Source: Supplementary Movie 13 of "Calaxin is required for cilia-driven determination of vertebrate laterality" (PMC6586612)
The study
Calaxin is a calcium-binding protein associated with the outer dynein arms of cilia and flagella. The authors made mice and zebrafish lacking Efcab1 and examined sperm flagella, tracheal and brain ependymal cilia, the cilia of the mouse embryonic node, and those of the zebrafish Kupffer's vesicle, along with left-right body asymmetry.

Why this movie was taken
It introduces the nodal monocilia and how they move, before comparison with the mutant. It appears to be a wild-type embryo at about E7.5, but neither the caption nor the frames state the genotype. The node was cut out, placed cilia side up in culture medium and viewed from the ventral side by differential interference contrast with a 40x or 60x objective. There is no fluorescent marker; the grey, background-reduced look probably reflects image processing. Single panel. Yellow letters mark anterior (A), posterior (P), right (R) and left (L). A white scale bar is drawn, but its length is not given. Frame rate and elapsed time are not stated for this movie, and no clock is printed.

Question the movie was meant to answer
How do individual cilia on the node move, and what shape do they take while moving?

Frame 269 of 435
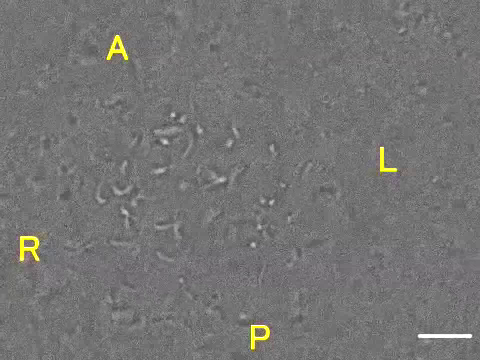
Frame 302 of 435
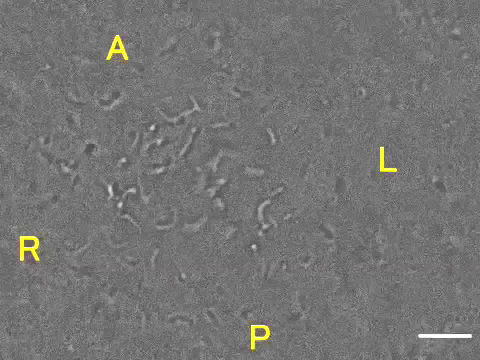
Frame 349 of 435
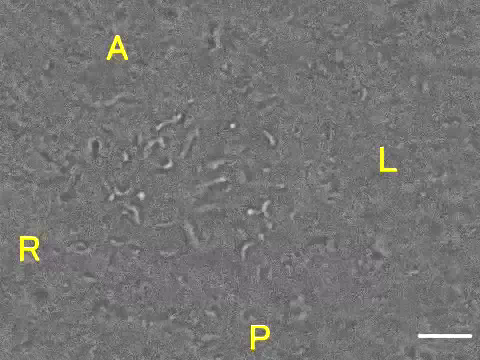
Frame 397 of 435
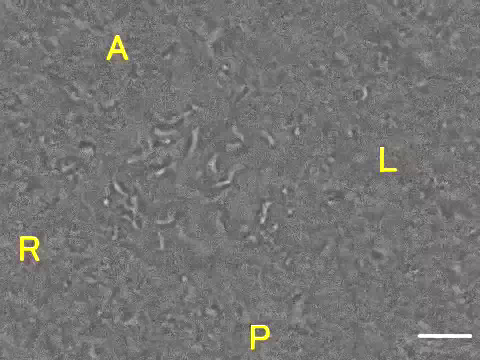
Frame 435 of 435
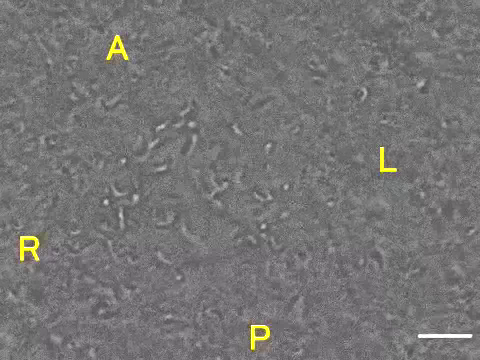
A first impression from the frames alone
A regularly rotating nodal cilium slows and stalls while its close neighbour keeps its pace. In frames: the arm made clockwise turns of about 34 frames. From about frame 280 its anterior-to-left sweep took about 20 frames instead of 8-14. By about frame 325 it hung between left and posterior, and it does not clearly complete another turn. The timed cilium just posterior to it kept turning every 28 frames or so, which argues against general loss of energy or temperature. Inference: a switch-like arrest within one axoneme (dynein inactivation, a calcium effect on outer arms, light damage) or a mechanical snag on the adjoining still rod. Frame rate is unknown, so the real length of the arrest is unknown. Caution: at the sparse contact-sheet sampling, bright spots sit near the leftward end of the adjoining rod around frames 349, 360 and 435. Residual out-of-plane motion or a neighbour crossing cannot be fully excluded.

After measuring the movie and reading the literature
The "stalled" nodal cilium never stops rotating
A cilium in the mouse embryonic node that seemed to slow and stop partway through the movie in fact makes five more turns of about 21 frames each before the movie ends; the apparent arrest most likely comes from reading a crowded group of overlapping cilia from still pictures.

The claim is that one rotating cilium in the right-hand cluster of a presumed wild-type mouse node slows from about frame 280, hangs from about 325 and does not clearly turn again, while a neighbour keeps pace.

What cannot be tested comes first. The proposed causes (dynein, calcium, light, a snag) have no readout in this movie, and no other movie opened resolves comparable cilia. What can be tested is whether the cilium stopped, and whether it is the same cilium before and after.

It did not stop. The bright spots flagged at frames 349, 360 and 435 place the arm at a base near (131,195). It passes one point every 20.4 frames up to frame 305 and every 21.6 afterwards, with 5 of 5 expected passages after 324: 345, 365, 387, 408, 432. Clockwise stripes in the kymograph run to the end. When the cluster is artificially frozen after 325, passages fall to zero and periodicity vanishes.

It is the same cilium, as far as the pixels tell. The average turn before 305 resembles that after 324 (r=0.77), and with the timing point masked, 5 of 5 late turns align in phase with the early average. The last turn is weak (r=0.31), single-turn correlations are modest, other timing points show side peaks, and an automatic phase tracker failed. These leave a small doubt, not a stall.

The posterior neighbour is less steady than claimed: its spectrum stays at 23-27 frames, but autocorrelation is inconsistent. A third cilium, on the image-left side, does something odd: about 120 frames, from 194 to 315, without a clear full turn, then three turns of 37-43 frames. Two extra peaks within that gap and overlap with a slow neighbour leave continuity unproven. Even if the reader meant this one, it turns three times after 315, so the finding as written fails. It is one event and only a lead.

Why the stills misled is inference: overlapping shafts, and sampling every 12 frames or so against a 20-frame turn.

The paper uses the movie only to show bending during rotation. Fig. 4f shows repeated loops for 6 of 6 wild-type tips, without a time axis; irregular kymographs in Fig. 5 are mutant zebrafish; the supplement has no nodal motility. The searches showed no report of transient arrest of a wild-type node cilium, which matters little, because the arrest is not there.

Verdict: observation not confirmed; interpretation not supported.

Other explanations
1. Arrest of the arm from frame 325 by dynein inactivation, calcium, light damage or a snag: contradicted by 5 of 5 turns and the freeze control; about 2%. The causes themselves cannot be tested here (no calcium signal, no dose series), and there is no arrest for them to explain.
2. A neighbour crossing the gate hides a stalled arm: tested in a check. Late turns share the early turn's base, path and phase, also with gate pixels masked (5 of 5); about 3%, the weak last turn being the main doubt.
3. The reader meant the image-left cilium near (107,198): possible (about 25%), as it has a turn of about 34 frames (152 to 186, by eye) and a real slow interval. The stated finding still fails: three turns follow frame 315.
4. For that slow interval only, guesses not tests: contact with the cup cilium (45%), intrinsic irregularity or tilt change (35%), confusion of two shafts (20%). Global slowing or a playback change is ruled out because the arm holds about 20 frames.

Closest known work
Nearest opened: PMC6586612 (source; passages, figures 4 and 5). Same: wild-type nodal cilia rotate in repeated loops, as the arm does; its irregular motion is in mutants. Nothing is left as new for the claimed arrest, since it is absent. PMC3866868 (opened, passages): review, wild-type nodal monocilia rotate clockwise seen ventrally; same direction here, no single-cilium stalls in the passages read. PMC7817014 (opened, passages): Cfap53 mutant node cilia are permanently immotile; differs, genetic and not transient. PMC5589754 (search opening only): calaxin knockdown uncoordinates sea urchin monocilia. PMC6097603 (search opening only): model cilia chains with wobbles and phase defects; distant analogue for the slow turn. Seven searches showed no report of transient arrest of one wild-type node cilium; titles and openings only, so weak evidence.

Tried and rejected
First freeze control: residual motion leaked into the noise and it still fired; rebuilt with noise from an empty patch. Phase unwrapping by dynamic programming: slipped onto static rods and miscounted turns visible by eye. Field-wide regularity scan: 16 regular gates, several with one long gap, but these are pixels, not verified cilia, so no rate of pauses is claimed. Movie 14 spectral map: dominated by debris. Repeated or frozen frames: none.

